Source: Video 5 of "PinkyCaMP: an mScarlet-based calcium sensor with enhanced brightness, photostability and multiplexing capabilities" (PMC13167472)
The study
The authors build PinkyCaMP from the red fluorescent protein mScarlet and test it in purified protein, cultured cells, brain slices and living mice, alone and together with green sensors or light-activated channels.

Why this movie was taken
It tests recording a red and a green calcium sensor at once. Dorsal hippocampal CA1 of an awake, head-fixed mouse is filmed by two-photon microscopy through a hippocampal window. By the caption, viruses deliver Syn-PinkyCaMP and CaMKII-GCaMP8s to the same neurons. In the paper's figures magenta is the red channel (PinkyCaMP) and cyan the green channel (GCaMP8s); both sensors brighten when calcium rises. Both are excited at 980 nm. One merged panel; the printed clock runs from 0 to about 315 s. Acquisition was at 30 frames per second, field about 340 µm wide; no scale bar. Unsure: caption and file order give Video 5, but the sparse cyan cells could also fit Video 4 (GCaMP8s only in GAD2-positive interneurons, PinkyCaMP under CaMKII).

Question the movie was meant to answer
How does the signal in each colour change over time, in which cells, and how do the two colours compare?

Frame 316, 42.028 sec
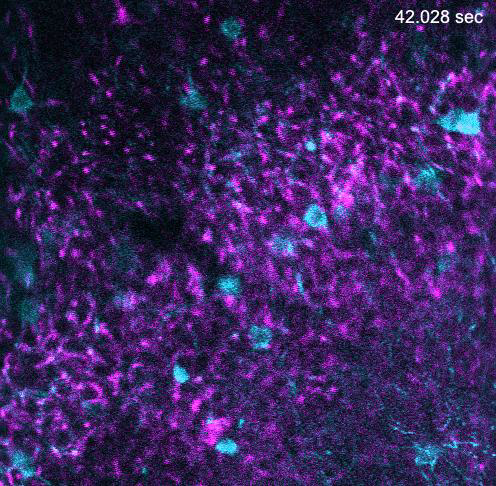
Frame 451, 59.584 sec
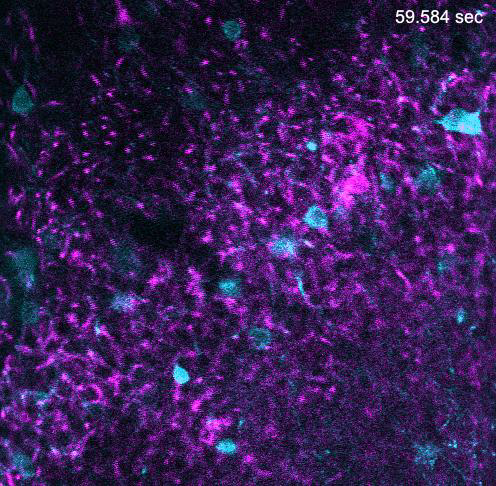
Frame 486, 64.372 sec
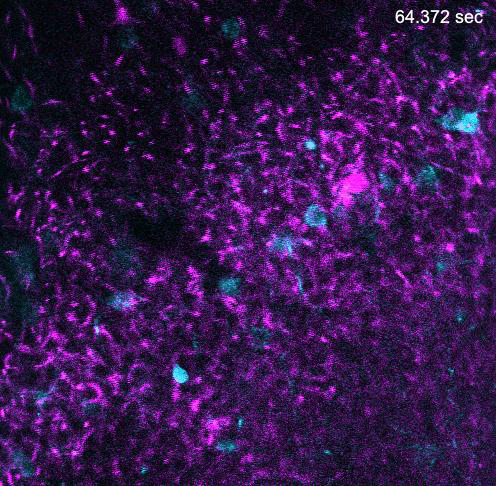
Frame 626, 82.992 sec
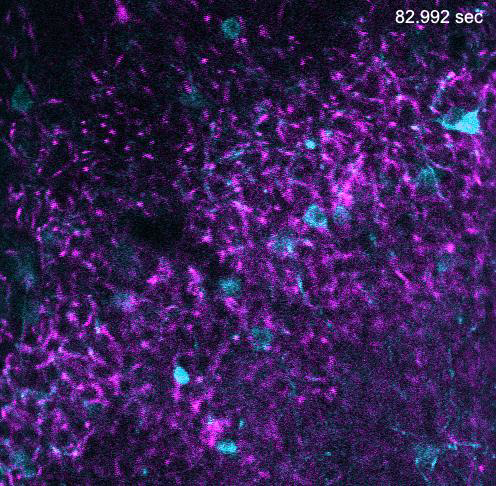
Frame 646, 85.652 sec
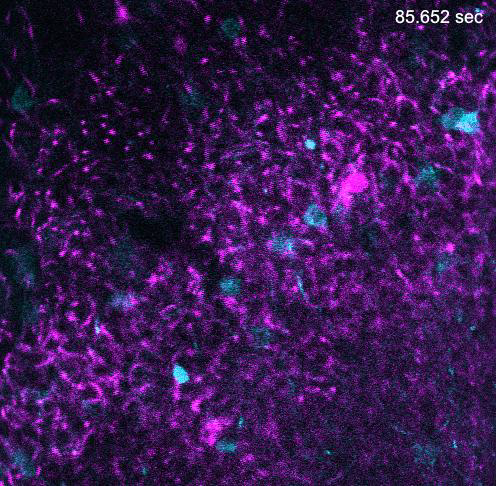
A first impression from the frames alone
Ensemble calcium rises before the tissue moves, with a variable lead, and one doubling has almost no motion. Seen: the rise begins near 40 to 41 s and the PinkyCaMP pattern shifts only from about 45 s; pulses begin near 176.6 s and the shift at 179.3 s; the rise begins at 226.6 s and the shift after 227.7 s. The doubling near 1.6 s leaves the pattern nearly unchanged. Known: most CA1 parvalbumin and somatostatin interneurons follow running speed (PMC10808551), and brain motion is linked to locomotion onset (PMC5327464). Inference: the drive may belong to arousal or movement preparation rather than to movement itself. A lead of one to several seconds that varies between episodes would be unusual for a purely motor signal, although brain displacement could itself lag running.

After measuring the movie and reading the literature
Inhibitory cells switch on near first tissue shift
In one awake mouse, hippocampal inhibitory cells brightened together within about a second of the first small tissue shift in three of three episodes, so most of the apparent head start reflects a later, larger shift being easier to see.

The decisive tests cannot be run here. The movie carries no speed, pupil or whisker record, registration removed bulk movement, and there are three onsets from one mouse sampled at 0.53 s. Cause therefore stays untested; only timing can be judged.

The cyan cells are GAD2-positive interneurons: field and episodes match Extended Data Fig. 7, while the file captioned Video 4 shows the co-labelled field of Extended Data Fig. 8. The question is whether this CA1 inhibitory population brightens before the tissue moves.

I measured bending within each frame from the red channel. Simulated green bleed-through up to 40% leaves the displacement measure unchanged, and imposed warps are recovered.

In 3 of 3 episodes the sustained rise falls within about 1.1 s of first detectable movement, and in 2 of 3 within half a second by every criterion. In the first, calcium is up from 41.0 s, the red pattern departs from 41.5 s, and bending passes threshold at 42.0 s and reaches -1.3 to +1.0 px at 42.6 s. What the reader saw at 45 s is a second, larger phase. In the second, the early pulses at 176-178 s are ordinary background pulses; calcium and movement become sustained together at 179.3 s. In the third, both creep up around 227-228 s. The 1.6 s peak has small, not absent, movement.

Several results go the other way. In the first episode bending is intermittent until 45 s, and by a strict three-sample rule it starts only at 46.3 s, 5.3 s after calcium. One pulse at 39.9 s exceeds all 36 quiet pulses without deformation. The calcium-movement correlation peaks at zero lag but leans towards calcium first. Among quiet pulses, 16 of 36 coincide with clear small movement and 11 of 36 with none, although the zero-lag link is far above chance (0 of 5000 shifts). A real lead therefore remains possible, at about 20%, resting on one episode.

Population brightness is already high during the small-movement phase and does not rise when deformation grows, but this is one episode of three, and 5 of 12 cell regions were in fact higher in the larger phase.

The nearest paper opened links CA1 tissue motion to locomotion onset (PMC5327464); others link CA1 interneurons to running (PMC10808551) and to facial movement during immobility (PMC13400744). The source paper plots the episodes without movement. I judge the seconds-long variable lead mostly a visibility effect (about 65%), leaving a modest case of known movement- and state-related inhibition.

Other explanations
1. Calcium rises first by a variable one to several seconds (first reader's arousal or preparation). For: 39.9 s pulse above all 36 quiet pulses, no deformation; about 4 s before large deformation and 5.3 s before sustained M in episode 1; asymmetric correlations. Against: res and single M samples raised from 41.5-42.6 s; lead zero in episode 2 and within 0.5 s in episode 3; zero-lag peak. About 20%, resting on 1 of 3 episodes.
2. Arousal drives both small movement and interneurons without a measurable lead. Fits as well as the best explanation and is not separable from it; needs pupil, whisking and wheel.
3. Focus change creates the green rise. Against: green is bright at 43-45 s with res 0.094-0.102; g unrelated to M within episodes. Not directly tested with a z-stack. About 5%.
4. Green bleed-through or red activity fakes early deformation. Bleed-through: simulation up to 40% leaves M unchanged and res at 0.085, below the 0.096 at 41.5 s. Red neuropil activity altering res was not simulated. About 5%.
5. Bulk movement earlier than the rise, removed by registration: not testable; it would shorten the lead further.

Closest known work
Nearest, opened: PMC5327464: awake-mouse CA1 two-photon; lateral motion 'tightly linked to locomotion onset', 5.6-fold larger in walk-run epochs. Same: CA1 tissue motion as readout. Differs: speed measured; in the passages read, no interneuron population timed against motion. Left as new here: only the near-joint onset of a GAD2 ensemble and within-frame deformation, 3 of 3 episodes in one mouse.
PMC10808551 (opened): 63.7% of CA1 PV and 56.6% of SOM interneurons positively speed-modulated; notes head motion from grooming, whisking, stretching. No lead in passages read.
PMC13400744 (opened): whisker-pad events in immobile mice track arousal; CA1 theta and fast-spiking interneuron rhythmicity scale with event duration. Electrophysiology, face motion measured.
PMC6428725 (opened): CA1 interneuron calcium differs between running and immobility; dendrites, no onset timing in passages read.
PMC10238096 and PMC7318612 (abstracts only): neuromodulatory axons with whisking/locomotion; axial motion correction with a marker channel.

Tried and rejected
Whole-field phase correlation: at most 1.2 px, cannot time onsets after rigid registration. Block phase correlation: 0.47 px already at 41.5 s, back to 0.14-0.22 at 43.1-44.7 s, so early deformation is intermittent. Frame edges searched for traces of applied shifts: nothing usable. Crosstalk as cause: rejected by simulation. Calcium tracking movement size: none within episodes. Searches for interneuron rise before movement onset and brain motion before locomotion: no direct match returned. Not run: finer sampling than 0.53 s (frames not decoded), per-cell onset times, z-stack comparison, GCaMP8s saturation, simulated red activity.

